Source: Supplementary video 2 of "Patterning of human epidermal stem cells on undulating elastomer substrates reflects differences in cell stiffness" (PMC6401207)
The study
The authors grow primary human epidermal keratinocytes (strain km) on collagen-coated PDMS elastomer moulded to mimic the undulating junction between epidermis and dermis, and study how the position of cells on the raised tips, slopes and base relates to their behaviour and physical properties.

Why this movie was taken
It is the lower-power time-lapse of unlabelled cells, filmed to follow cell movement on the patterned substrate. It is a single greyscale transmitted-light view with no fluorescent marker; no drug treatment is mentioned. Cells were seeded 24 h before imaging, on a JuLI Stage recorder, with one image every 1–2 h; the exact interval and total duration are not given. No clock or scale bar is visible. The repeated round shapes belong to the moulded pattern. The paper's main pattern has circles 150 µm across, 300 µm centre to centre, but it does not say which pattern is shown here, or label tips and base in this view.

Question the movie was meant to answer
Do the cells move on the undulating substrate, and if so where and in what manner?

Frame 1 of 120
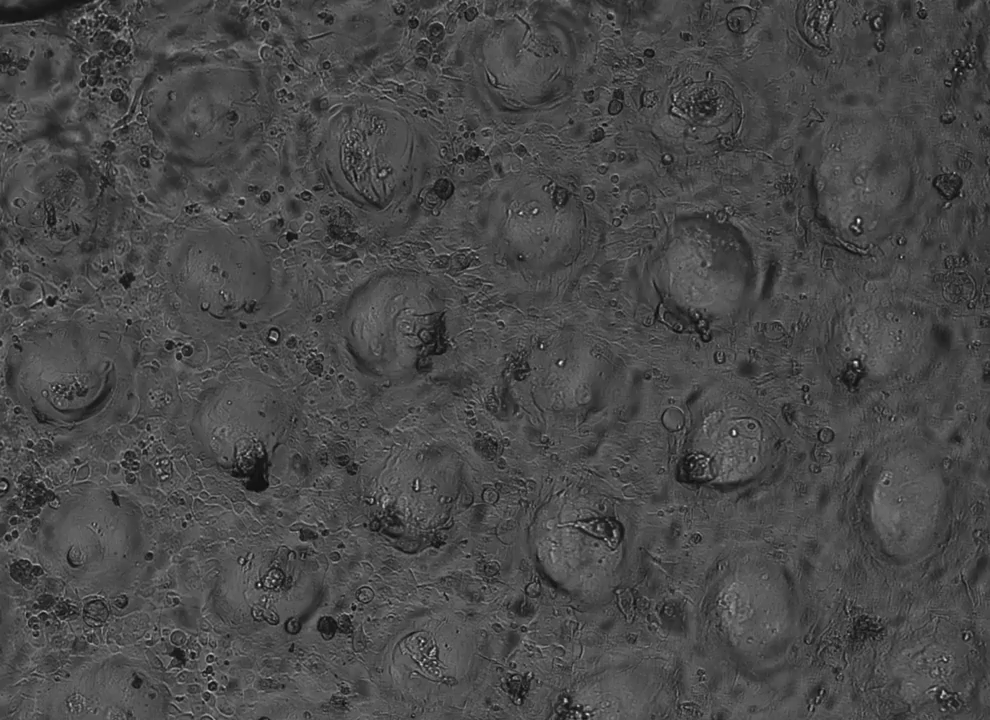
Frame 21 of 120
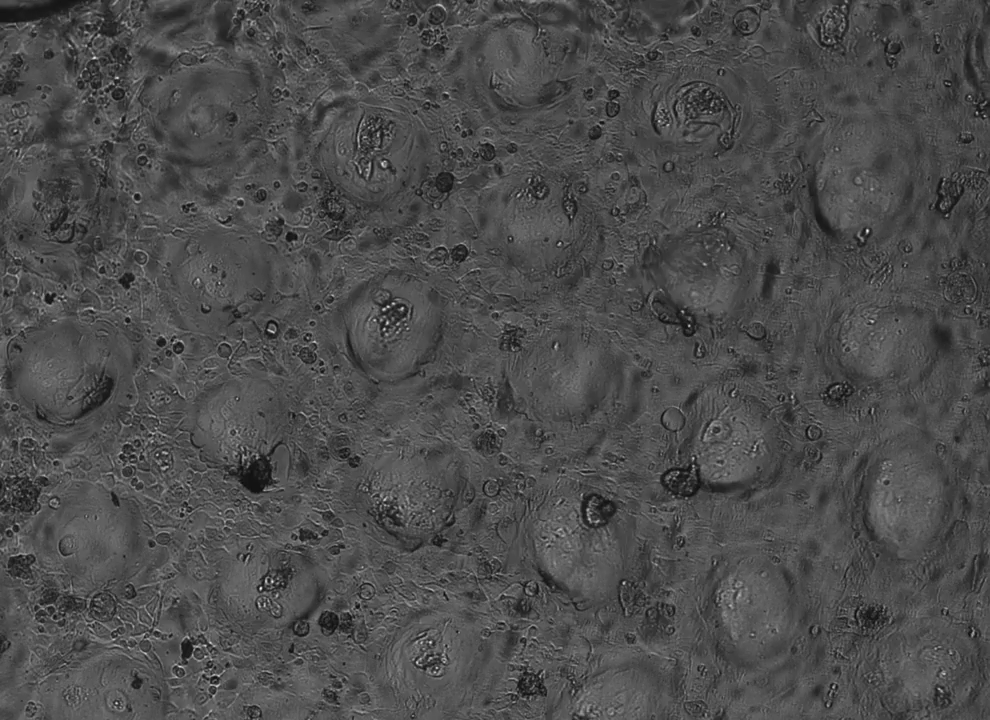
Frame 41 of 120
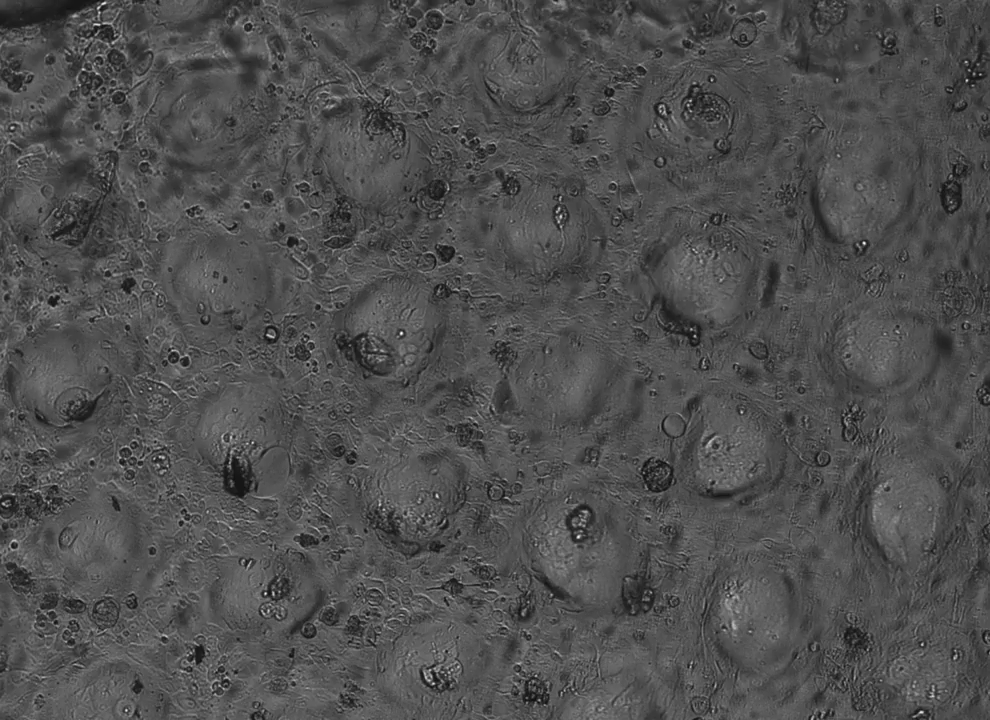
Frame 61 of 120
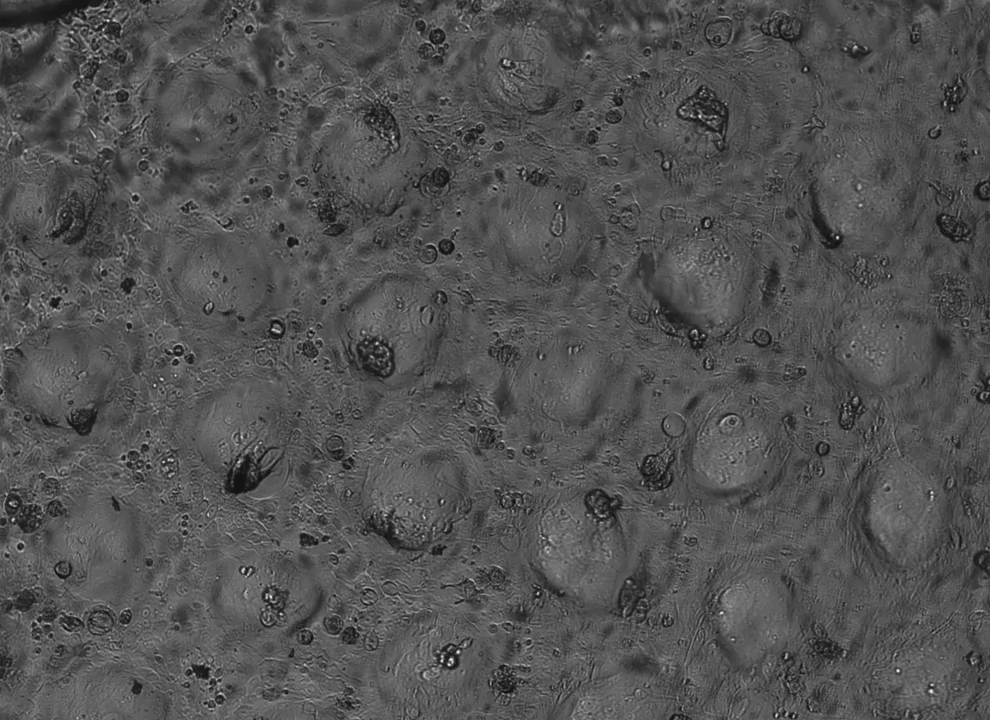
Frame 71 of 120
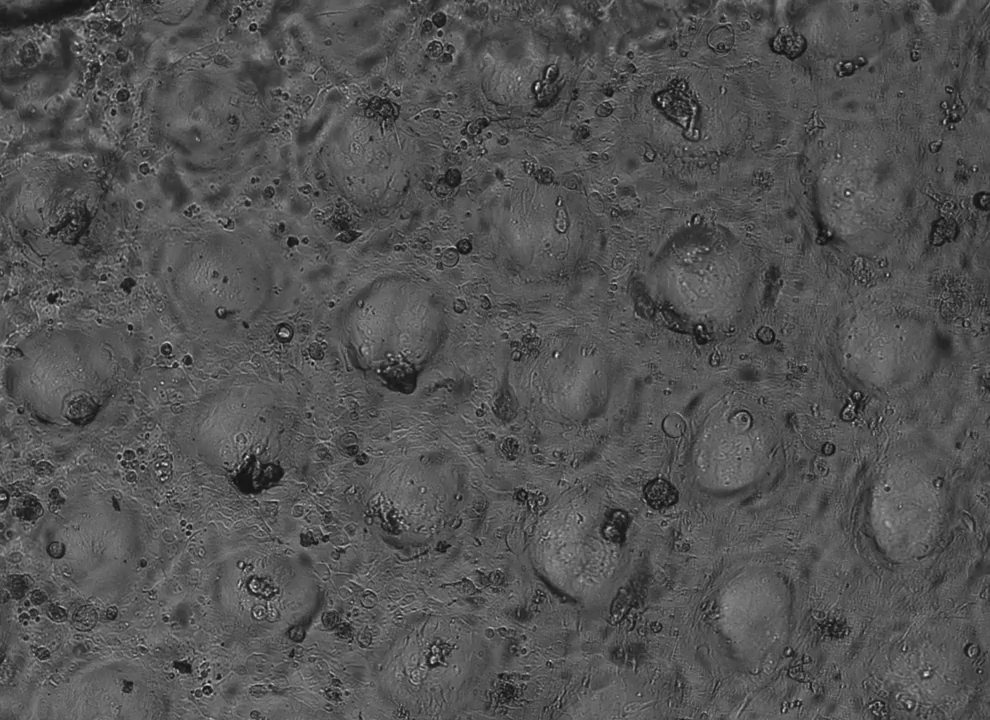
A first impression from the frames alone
Possible net loss of aggregates from features beneath apparently random wandering. Seen: several aggregates that start on features end beyond a rim. These include the left-of-centre ball, the dark lower-left cluster, the top central cluster and a group near the top-right edge that lies between features from about frame 71. One far-left clump returns onto its own feature, but I see no aggregate climb onto an empty feature. Inference: individual paths look directionless, but leaving may be easier than entering, so features slowly clear. Compaction could weaken grip and let groups slide down. Established knowledge: suprabasal, differentiating keratinocytes have reduced integrin-mediated matrix adhesion. The count is small and judged by eye.

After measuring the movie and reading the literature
Skin-cell clumps thin out on domes
In one film, 19 of 23 rounded bumps lost visible clumps of human skin cells as the clumps balled up and some moved off, but the traffic could not be told apart from undirected wandering, and at least one clump moved the other way, onto an empty bump.

The decisive tests are missing: there is no flat control, replicate field, tilt or adhesion marker, so why clumps leave the domes is untested. The one test that could be run, exit against entry, did not support a one-way rule.

Human keratinocytes were grown on rubber moulded into rounded domes, and clumps of cells move over it. The first reader thought clumps leave domes more easily than they return, so that domes slowly clear.

The movie is shorter than it looks: 120 frames contain 12 distinct images. After correcting one five-pixel jump, coarse texture inside domes fell from 14.9% to 8.8% of area, in 19 of 23 domes (p=0.0013), while 12 discs between domes did not change. At the strictest threshold, texture between domes fell somewhat too. Domes initially loaded can mainly lose, which was not corrected.

Part of the loss is compaction: ragged patches draw together into balls. Part is departure. About 6 of 17 clumps seen on domes end outside, one with inferred identity and one at the image edge. About five remain on domes at the end. The top central clump only reaches the rim, and the lower-left cluster straddles its rim throughout. The claim that nothing climbs onto an empty dome fails: a large round body and a small cell move from outside a lower-left dome to inside it over images 9 to 12.

Does leaving beat entering? I kept each track's net displacement but spun its direction at random. At one setting this predicts 6.2 exits and 1.8 entries; 8 of 25 and 1 of 33 were found. Over four settings, exits gave p 0.07-0.23 and entries p 0.32-0.89. Exits were above expectation each time, so a weak bias remains possible, but the settings share images, the links were not all checked and power is low. A stricter count gave more entries than exits at one setting.

The paper describes push-and-pull movement in this film, mostly at bases. Its Fig. 2F shows tip density below base by 24 h and lower again at four days, so the population trend is already plotted, though clumps are not followed. Figs 3-6 were not opened. Keratinocytes also gather at the foot of steps (PMC12467466).

Verdict: in this one field the clearing is real but modest; an ordinary explanation suffices.

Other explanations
(a) Easier exit than entry (gravity on a convex cap, weak integrin grip): for, consistent small excess of exits, and H and N stay off after leaving; against, null not rejected, an entry onto Q, about five clumps still on domes at t12. About 0.2. (b) Curvature guidance into concave regions: same evidence, not separable from (a) here. About 0.1. (c) Focus or brightness artefact: mean brightness rises 73->88, focus changes at upper left, and at the strictest threshold off-feature texture also fell; but contrast was normalised per frame and control discs did not change. About 0.1 as main cause. (d) Feature edges were placed by eye and domes refract, so on or off near a rim is ambiguous. (e) Regression to the mean: features loaded at the start can mainly only lose; not corrected. (d) and (e) add to, rather than replace, the best explanation.

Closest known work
Nearest opened: PMC6401207 (source) plots the population outcome, thinner tips and fuller base by 4 d; it does not follow clumps. PMC12467466 (opened, passages): keratinocytes accumulate at lower corners of steps without local proliferation, cause unclear, movement suggested; same direction, but sheets not balls. PMC6388717 (opened, passages): dynamic version of this junction model, fixed endpoints, live imaging left to future work. By abstract only: PMC6162274, single cells avoid convex regions (curvotaxis); PMC10041104, curvature detaches thin adhesive sheets from spheres. Left as new: only the description, in one field, of patches compacting on domes and about 6 of 17 clumps leaving. Three searches; absence from print is not established.

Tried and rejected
Treating 120 frames as independent time points (only 12 real images). A common exit direction from tilt or flow: exits seen downward, down-left and upward; many rim clumps lie at lower-left rims where domes are also optically darker, so not tested or claimed. Automatic tracking of exits by mean position: found only 4, 3, 1 or 2 exits, missing several seen by eye, and 4 entries at the lowest threshold, which goes against clearance; links for B and M look wrong, I and W look like rim jitter, judged from positions and not re-tracked.

